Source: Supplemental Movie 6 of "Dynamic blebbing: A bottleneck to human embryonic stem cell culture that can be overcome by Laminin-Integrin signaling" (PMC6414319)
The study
The authors dissociate colonies of human embryonic stem cells (H9 line) into single cells with Accutase, replate them and film them live. Blebs are protrusions of the plasma membrane. The authors compare blebs of freshly plated cells ("dynamic") with those of dying cells ("apoptotic").

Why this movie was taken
Movies 6 and 7 are cited together as real-time recordings used to time individual blebs in the two conditions. The caption does not say which is which; from the order, this is probably the freshly plated condition (0 to 1 h after plating), without drug treatment. The results say these cells were on Matrigel; the methods say non-coated dishes. The image is a single greyscale panel, apparently phase contrast, with no fluorescent marker. It was recorded off the BioStation IM monitor with a camcorder at 30 frames per second. Many file frames are repeats, and no clock or scale bar is printed, so the real time per frame and the scale are unknown.

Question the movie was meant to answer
How do individual blebs on these cells change in size over time, and how quickly?

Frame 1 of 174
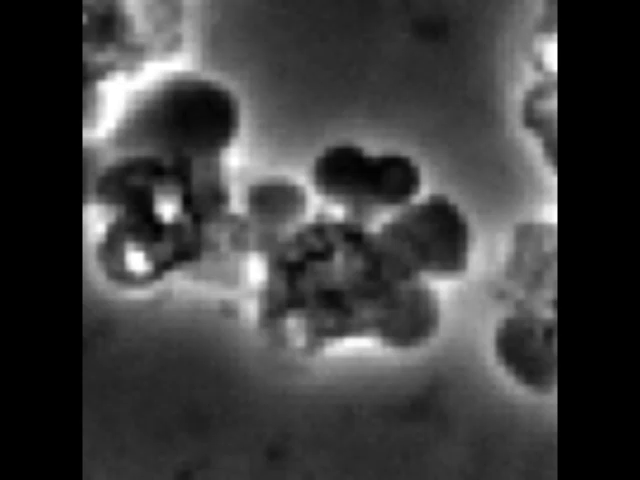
These are human embryonic stem cells recently separated from their colony, and at least two of them appear to be caught in the middle of blebbing. The central cell has a granular body, where organelles are packed, ringed by several smooth, rounded lobes. The neighbouring cell bears a large, smooth, phase-dark lobe above a body containing bright spots, possibly vacuoles or refractile granules. The lobes' even texture suggests blebs filled mainly with cytosol and few organelles, though a single frame cannot exclude adjoining cells or detached fragments, especially for the paired dark lobes above the central cell.

In other work, dissociating these cells removes E-cadherin contacts and raises Rho/ROCK signalling, so myosin II over-contracts the actin cortex. Pressure then drives cytosol out wherever the membrane peels from the cortex or the cortex breaks. A bleb stops growing as actin reassembles beneath its membrane, and myosin pulls it back, typically expanding over seconds to tens of seconds and retracting more slowly. Dying cells can also bleb through caspase-activated ROCK1.

The movie asks whether individual blebs complete this cycle, and how fast. The variety of lobe sizes is compatible with unsynchronised blebs, but neither growth nor retraction, nor the cells' viability, can be judged yet.

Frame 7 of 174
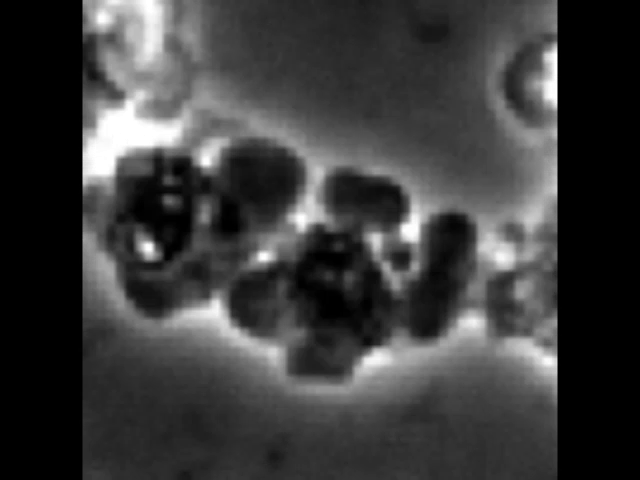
The cells have redistributed their protrusions around the surface, as expected if blebs turn over under a contracting cortex. The central cell now bears smooth lobes on its lower left and underside, where none stood out before, while its two right-hand lobes have given way to one elongated lobe. The paired lobes above it now form a single elongated lobe, perhaps by merging, though overlap is possible. The neighbouring cell has lost its large upper lobe and carries a broad one on the side facing the central cell. This could be a new bleb, or the old one travelling round the cortex as its membrane detaches ahead and reattaches behind.

Both granular bodies look darker and more compact, probably from contraction or rounding, although focus could contribute. Background specks stay put, so the cells themselves changed.

The rearrangement appears in one recorded update, after repeated images, so neither expansion nor retraction can be followed or timed. Such mobility favours active contractility but does not exclude dying cells.

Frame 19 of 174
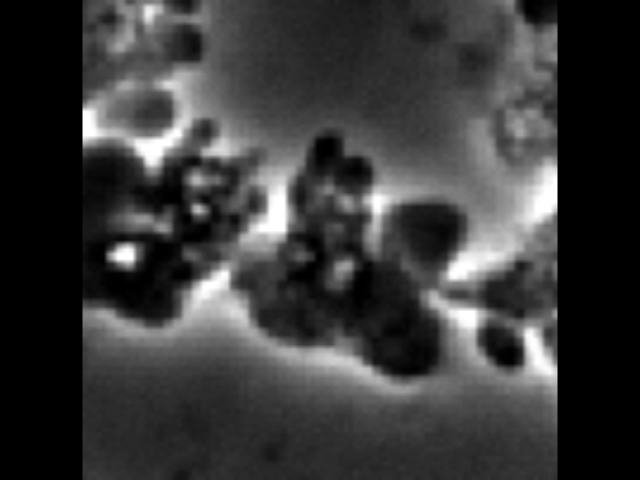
Both cells keep replacing their blebs, and at least one large bleb has now come and gone. The central cell pushed out a very dark, smooth lobe on its lower left, then lost it by the next recorded update, when a large lobe stood at its lower right and small knobs capped its top. The first bleb probably retracted as actin and myosin rebuilt a cortex beneath it, with pressure released at another weak site, although sideways travel along the underside is possible. The knobs could be new blebs or shrinking remnants.

The neighbour's smooth lobes facing the central cell gave way to small knobs, while a broad lobe bulged from its opposite side. Its granular contents now lie nearer the central cell, so the cell body shifts or deforms along with its membrane.

The bodies' earlier darkening was not progressive compaction, since both look looser and more mottled again. Growth and retraction still fall between updates, leaving their speeds unresolved.

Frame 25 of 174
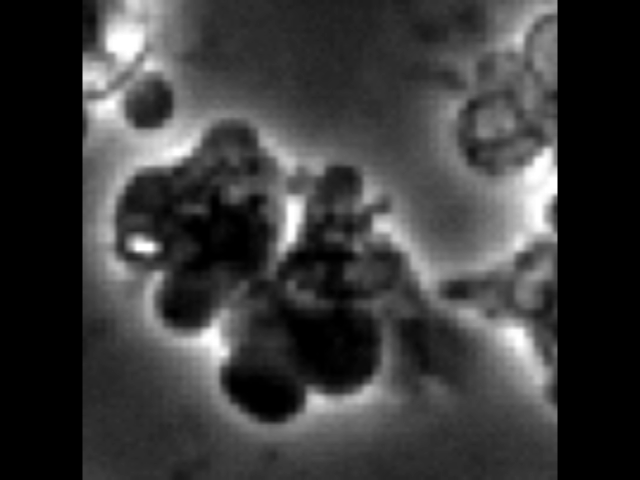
Both cells are still replacing large blebs, and the neighbour has now drawn in its far side. The broad lobe it had pushed away from the central cell is much reduced, leaving a more compact body with a smooth lobe underneath and a granular cap on top. Cortical contraction probably drove cytosol out of one weak site and into others, although the cell may also have shifted toward its partner. Its bright inclusion persists beside the retracted edge, which helps identify it as the same cell.

The central cell has exchanged its dark lower-right lobe for two large rounded lobes below, leaving paler material where the first stood. The old bleb may have partly retracted while new ones opened, or it may have swung round the base. The smooth lobe beside its upper right has also gone, by retraction or by moving away.

Bleb turnover therefore continues without obvious rupture, but the jumps still hide the speed of each phase.

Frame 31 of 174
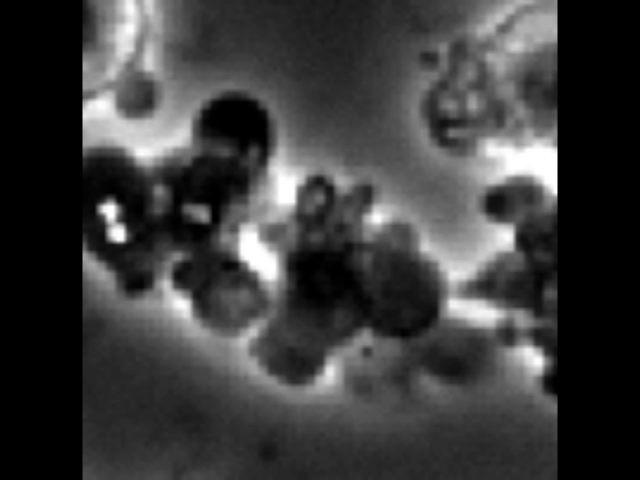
The neighbouring cell has reversed its last contraction, pushing out again on the side away from the central cell and raising a smooth, very dark lobe from its formerly granular top. The far-side bulge carries bright inclusions and is set off from the rest by a narrowed waist. Cortical squeezing there probably drives organelles outward along with cytosol, more a shape oscillation of the whole body than a simple bleb, although two overlapping cells would look similar. Its underside lobe has given way to a mottled one nearer the central cell.

The central cell has lost its two large lower lobes, leaving one smaller, paler bulge, while a large smooth lobe now fills its right side. Retraction below, with pressure released at a new weak site, fits best, but a bleb travelling round the cortex remains possible. Small knobs persist on its top, so blebbing there stays small.

Cells at the right also changed outline, so the activity is not confined to this pair. Each swap is again complete within one update.

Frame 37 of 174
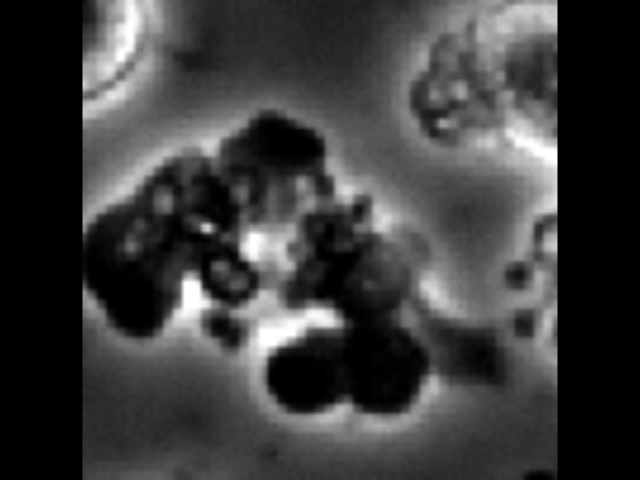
The central cell has pushed much of its volume into two very dark, smooth lobes beneath it, while the large lobe on its right has shrunk and paled and its body has become smaller and more granular. Contraction of the cortex around the body probably drives cytosol through weak sites at the base and holds most organelles back. The right-hand bleb may have drained into these lobes or swung downward to become one of them.

The neighbour has filled a smooth, dark lobe low on its far side, while its mottled underside lobe has shrunk to a small rounded one holding vesicle-like inclusions. Its waist has largely gone and granular material now spans it, which favours one deforming cell over two overlapping ones. The dark lobe on top now lies closer to the central cell, by travel or replacement.

The cells at the right have drawn back, leaving small round bodies that could be attached blebs or shed fragments. The corner cell has also lost its rounded bleb. Blebbing stays vigorous, but viability and phase speeds remain unresolved.

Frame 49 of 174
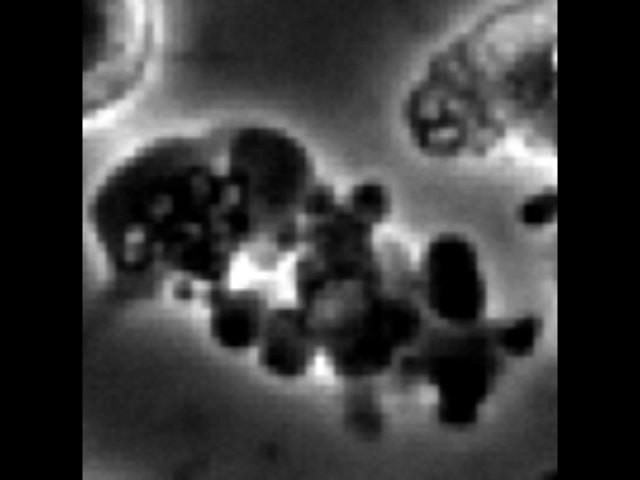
The neighbouring cell has carried one large bleb through growth and loss. The dark lobe low on its far side first enlarged further, then disappeared in a single update, while the small knob left from its top lobe gave way to a broad smooth lobe facing the central cell. Renewed cortex probably pulled the old bleb in while pressure opened a weak site opposite, and the granular body rounded up again. If this was one bleb throughout, it grew across more than one update, so not every phase is hidden between images, though real speeds remain unknown.

The central cell's paired lower lobes flattened into a band with a small bud, then gave way to a granular base with shorter knobs. A dark oval lobe appeared on its right and outlasted an update, moving slightly outward. This lobe and the branched dark mass below it now look almost separate from the body, so they could be blebs on narrow or out-of-focus necks, shed fragments, or parts of another cell.

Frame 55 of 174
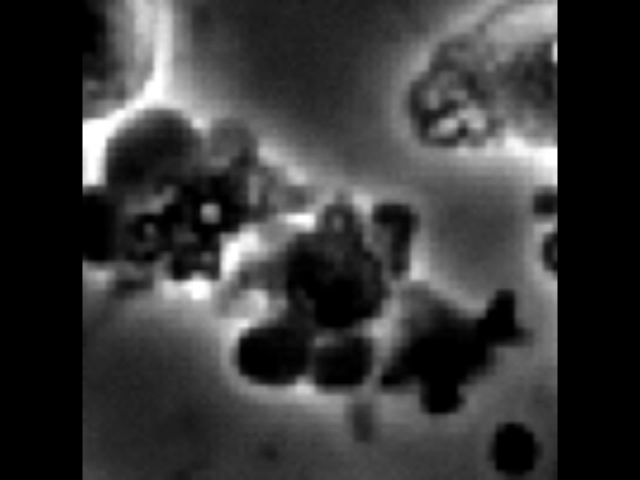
The central cell has again driven cytosol into its base: the short knobs there have given way to two smooth, dark lobes, while the granular body above has become rounder and more compact. Such repeated filling at the base suggests the cortex there is a persistently weak site, probably reopened each time myosin squeezes the body. Its top keeps only small knobs, one with a pale centre, plus a hooked strip beside it.

The neighbour has lost the broad lobe facing its partner, leaving a paler, smaller one, and now bulges smoothly at its top and on its far side. Retraction with new openings fits, though the old bleb could have travelled.

The isolated oval has gone, perhaps into the branched mass, which is broader and divided from the central body by a bright gap. This favours a separate cell or fragment over a central-cell bleb. A round, dark body now lies apart below it, possibly shed or drifting. The granular cell at upper right changed little, so activity is uneven between cells.

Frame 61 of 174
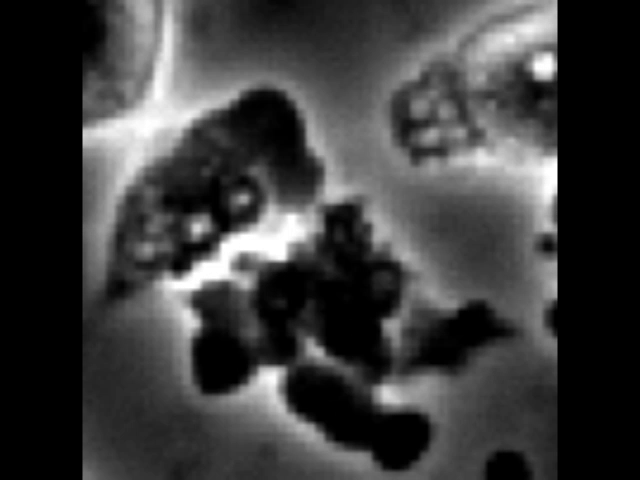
The neighbouring cell has pooled its scattered blebs into one broad protrusion. Its rounded far-side and top lobes have given way to a smooth flank that tapers at one end and swells at the other into a dark lobe curving toward the central cell. Contraction along the flank probably drove cytosol into that end, with bright inclusions left behind in the body. A top bleb could instead have travelled there.

The central cell has become more deeply lobed. Its compact body is now several dark clumps, and its paired basal lobes have been replaced by a round lobe on a paler neck and a long lobe with a rounded tip. The base thus remains a favoured bleb site, but the long lobe is nearly cut off by a bright gap and could be a fragment, perhaps from the branched mass, which has lost its lower projection. Such deep division could be vigorous blebbing or early apoptotic fragmentation; rejoining would favour blebbing. This again happened within one update, so phase speeds stay hidden.

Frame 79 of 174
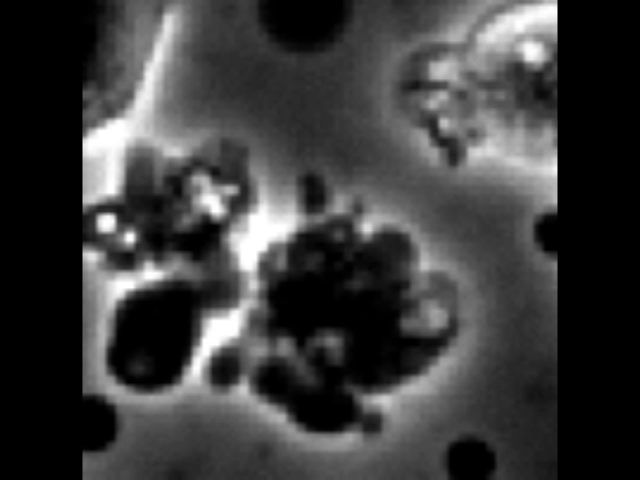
The central cell has gathered its deeply divided clumps back into one rounded, granular body, divided again on the way, and remains active. This favours reversible blebbing over apoptotic fragmentation, as contraction and cortex repair probably draw the lobes back in, though viability is still unproven. A curved, dark lobe still fills its base, and a paler bleb with a bright inclusion bulges on its right. The branched mass is gone as a separate object. It had kept roughly the same place and an angular outline through several earlier updates while smooth blebs were swapped around it, so it may have been a fragment or other cell that drifted off; absorption into the central cell is also possible. The basal lobe on a paler neck is gone, and small round knobs lie near its place in successive updates: one slowly retracting bleb, a pinched-off fragment, or different knobs replacing each other.

The neighbour filled a huge dark lobe on its far side, lost it within one update, then filled another underneath, apparently joined by a paler neck. Its body became clefted and smaller, with brighter inclusions, so cytosol probably drained into the lobe. Expansion speed remains unresolved.

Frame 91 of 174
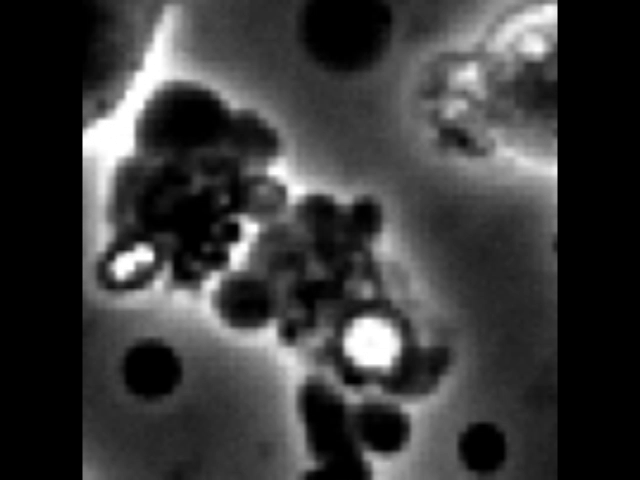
The central cell has come apart into lobes again soon after rounding up, so its gathering was only temporary. Its compact body first loosened into a ring of dark lobes, including a round bleb on its right. It then became narrower, with a round lobe facing its partner and elongated dark masses below, across a bright gap. These could be extended blebs, fragments or another cell, so reversible blebbing is less secure than I suggested. A large, very bright sphere with a dark rim appeared in one update; it could be a swollen vacuole, or a thick bleb facing the lens and bending light.

The neighbour drew in its huge underside lobe within one update while a broad, pale lobe with granules at its base opened on top. That site then held a smooth, dark lobe, either the same bleb becoming thicker or a replacement. Contraction probably pushed cytosol from base to top, while the bright inclusions stayed in their own far-side lobe. Retraction of large blebs can thus be as abrupt as growth at this sampling.

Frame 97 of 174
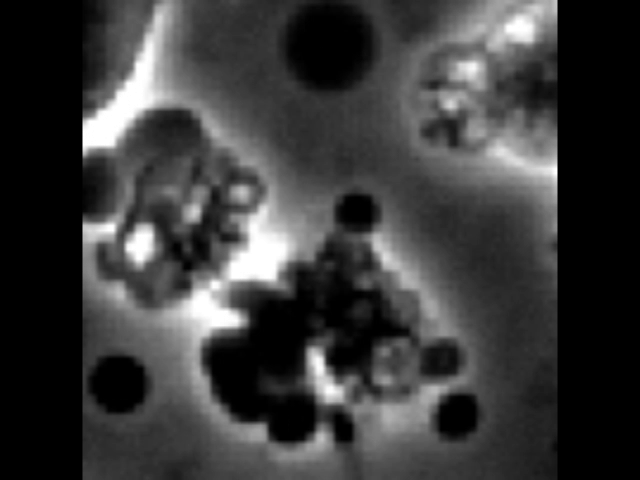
The central cell has shifted its blebbing to the side facing its partner. A cluster of smooth, very dark lobes spreads from its lower flank where only one round lobe stood, joined to the granular body above a bright cleft. Contraction probably drove cytosol there, though the elongated masses below, now mostly gone, may have swung up into it. That continuity favours attached blebs over fragments for at least part of this material. A round lobe at the cell's apex looks nearly pinched off.

The very bright sphere has given way to a paler, granular, rounded body of similar size in nearly the same place, still with a dark rim. The same compartment may therefore persist, as a swollen vacuole or thick lobe whose brightness changes with thickness or focus; replacement by another lobe is also possible.

The neighbour's top lobe has shrunk and paled, a dark one lies against its far side, and its bright inclusions now sit inside a paler, looser body, as if their lobe was drawn back in.

Free round bodies moved while the upper-right cell stayed put, so they are probably suspended debris or shed blebs. Phase speeds stay hidden.

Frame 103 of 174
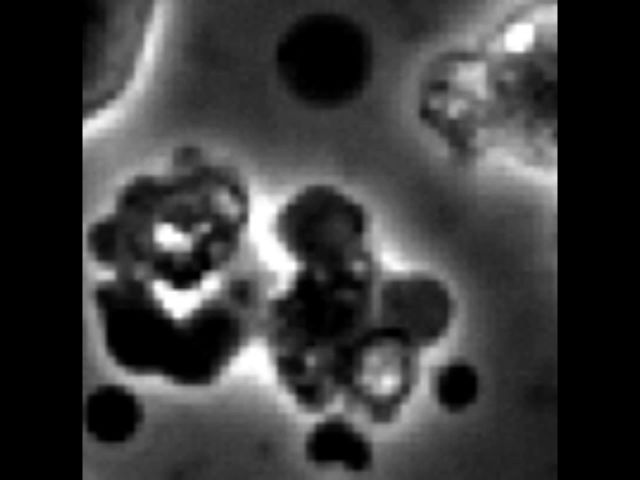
The neighbouring cell has probably squeezed cytosol from its top into its base. Its smooth top lobe has given way to small knobs and the body has become rounder and more granular, while a huge, dark lobe curves beneath it across a bright cleft. As the inclusions stay in the body, mainly cytosol seems to have moved. The central cell's dark cluster vanished from nearby in the same update, however, so this mass could instead be that material, displaced or wrongly assigned to the central cell.

The central cell is now an upright column with a broad smooth lobe on top and a paler one on its right. The near-detached apical knob has either filled into the broad lobe or been replaced by it; filling would mean it was still attached. A paired dark body below looks separate and could be shed.

The pale granular body at its lower right is bright-cored again, in the same place and still rimmed, which supports a lasting compartment. The whole exchange fell within one update, leaving phase speeds unresolved.

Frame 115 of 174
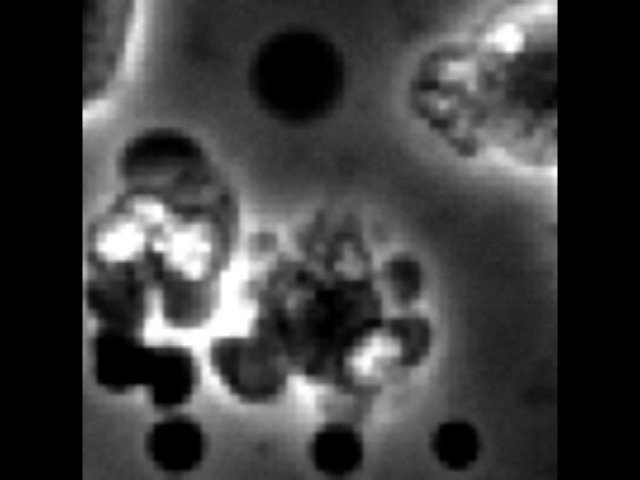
The neighbouring cell keeps shifting its largest bleb around its own edge. The huge dark lobe beneath it disappeared as a dark lobe filled its far side, then angular dark lobes returned at its base, apparently joined to the body by a paler neck. The bleb may have travelled round the cortex, or it may have retracted and been replaced twice. The return of dark mass beside the neighbour suggests that it belongs to this cell rather than to its partner. Free round bodies of similar size and darkness drift just below, however, so the angular pair could partly be such bodies resting against the cell. A smooth cap has also risen on top, and its inclusions have become two much brighter clumps, perhaps swollen vacuoles or thicker cytoplasm bending light.

The central cell replaced its top and right lobes with one large smooth lobe at its upper right, then lost it by the next update. A ragged granular crown and small knobs remain, as expected if myosin crumples the retracting membrane, while a new lobe opened toward the partner. Its bright-cored compartment persisted at its lower right throughout, supporting a lasting structure. Phase speeds stay unresolved.

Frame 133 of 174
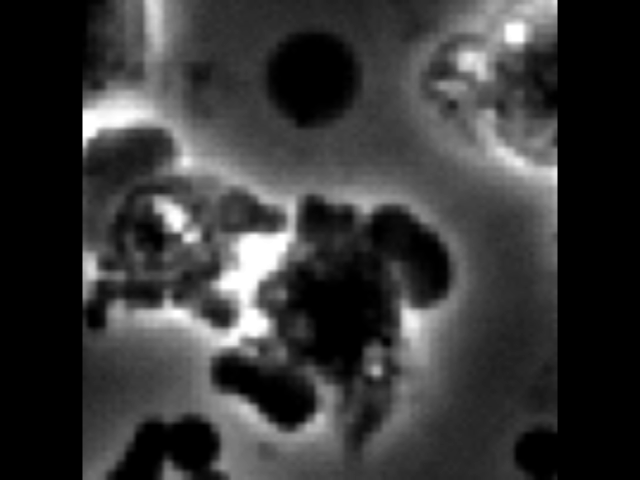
Both cells continue to bleb, and a few lobes seem to appear at once but fade in steps. On the central cell, a smooth, round apical lobe and an oval right-hand lobe stood out after one update. In the next, the apical lobe turned pale and granular while the right-hand one shrank and paled, before dark apical knobs and a long upper-right lobe replaced them. The dark lobes at the neighbour's base became one rounded lobe, then a smaller one, then a low strip. This would fit fast pressure-driven inflow and slower, myosin-driven retraction, reported elsewhere as 10-30 s and 1-2 min [PMC4632591]. Most lobes are exchanged at every update, however, so successive lobes at one site need not be one bleb, and the movie does not establish the difference.

The central cell first bore a thin, dark tail at its base, then filled a dark basal mass there, then drew out a granular tail again as another lobe extended below its partner-facing side. The neighbour swapped paired top lobes for a broad pale dome and then one lobe on its far side.

My case for a lasting bright compartment is weaker: it brightened, vanished behind or into the basal mass, and only a speck returned. The neighbour's inclusions also dimmed, so cell thickness or focus probably contributes.

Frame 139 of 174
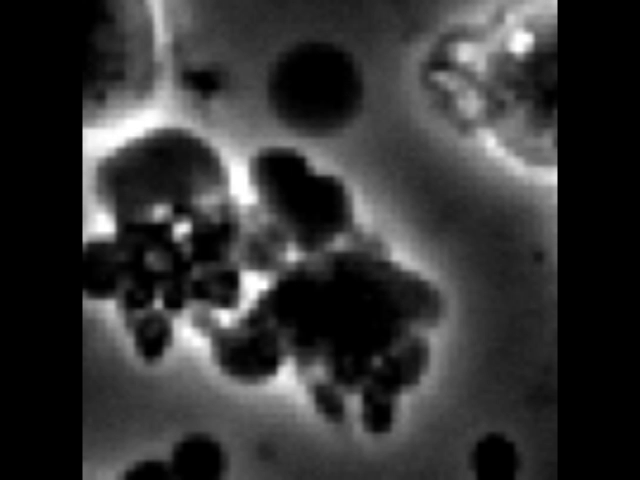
The neighbouring cell has probably contracted its body and driven cytosol upward: a broad, smooth dome now covers its top, where the far-side lobe may have swung round or been replaced. Beneath it, the loose, pale body has become darker and tightly lobed, and the low basal strip has given way to a cluster of small knobs plus a dark far-side lobe. Its bright inclusions stay below the dome, so the bleb again seems to admit mainly cytosol.

The central cell has exchanged its long upper-right lobe and small apical knobs for a large, two-part dark lobe leaning toward its partner. Its granular tail has shortened into stubby knobs, so this tail was a passing shape, like the one before it, rather than a stable extension. The elongated lobe low on the partner-facing side is now rounder and broadly joined to the body, which favours an attached, retracting bleb over a fragment.

The large free round body above stays smooth, unlobed and nearly constant in diameter while it drifts, so this remodelling belongs to the cells. Growth speed remains unresolved.

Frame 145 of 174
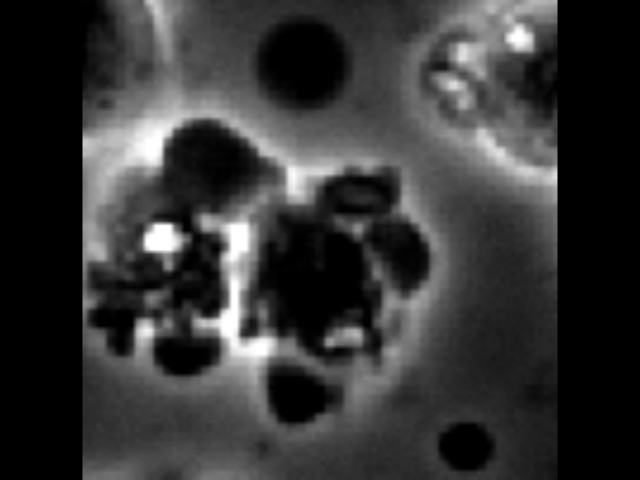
The neighbouring cell has again rearranged its top bleb, and the direction of the change cannot be settled from one update. The broad dome has become a narrower, darker lobe that tapers toward the central cell, with paler material where its far side stood. The bleb may have travelled as membrane peeled ahead and the cortex reattached behind, or the dome may have retracted beside a new bleb. The cell's basal knobs have given way to one smooth lobe, while its far-side lobe has become ragged. Its paired inclusions now appear as one larger, brighter patch, by clustering or focus.

The central cell has lost the two-part lobe leaning toward its partner and drawn its body into a more upright mass. A pale-centred lobe now caps it, and a smooth oval lobe bulges at its upper right. The basal knobs have gone, and a dark lobe lies below across a bright gap. If this is the former partner-facing lobe, my case for its broad attachment and retraction is weaker. A bright patch has also reappeared at the cell's lower right, near where the bright compartment was lost, so that structure may have been hidden rather than destroyed. Growth again falls between updates.

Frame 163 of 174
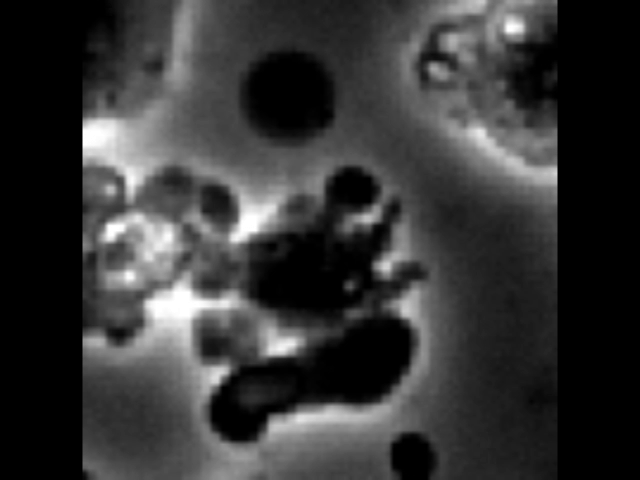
The central cell has drained and refilled its base. A broad dark mass filled there, against the body, then disappeared in one update, leaving a pale, loose body with low lobes. By the next, the body had become compact and dark again above a huge, two-part basal lobe. Renewed myosin contraction probably squeezed cytosol back through the weak base. The free bodies stayed dark and the upper-right cell changed little, so a general focus shift is unlikely, and the re-darkening argues against lysis. Thin, ragged strands now mark the flank that had carried round blebs, probably membrane folded during retraction.

The neighbour split its top bulge into separate lobes, formed a broad dark cap, then replaced it with several paler, rounded lobes around a bright, vesicle-rich body. Such repeated splitting and re-forming is hard to explain as one bleb travelling smoothly round the cortex. Its paling could be a loose phase like its partner's or early loss of integrity; later re-darkening would favour the former. Growth and retraction of the largest blebs each still fit within one update, leaving their real speeds unresolved.

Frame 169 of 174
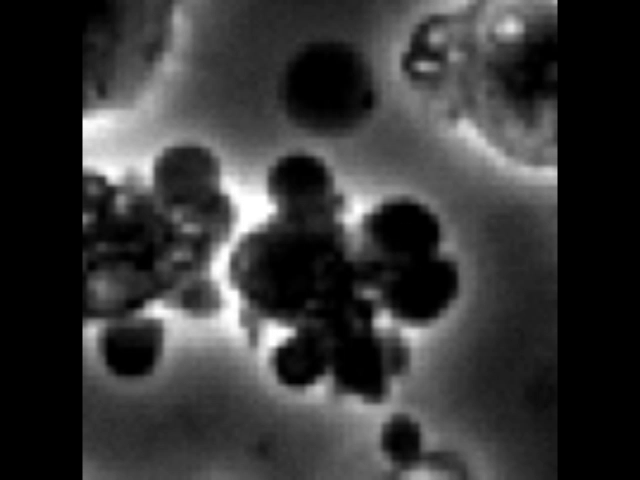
The neighbouring cell has recovered a dark, granular body after its pale phase, which favours a reversible loosening over early loss of integrity, although viability is still unproven. Its cortex probably contracted again: the scattered pale lobes have given way to one smooth, rounded lobe on top and a dark, round one underneath, while granular contents stay in the body.

The central cell has emptied its huge basal lobe, leaving shorter, rounded lobes there, while two large, dark lobes fill the flank that carried ragged strands. If those strands were folded membrane, the flank may have re-inflated as cytosol was redirected, but the two-part lobe could also have swung round from the base. The apical lobe now sits on a broad, paler neck, so it is attached. The pale lobes between the partners have largely gone, leaving a clear gap and a thin strand low on the central cell's side, possibly a retraction remnant.

All this fell within one update after a repeated image, so the speed of each phase remains hidden.

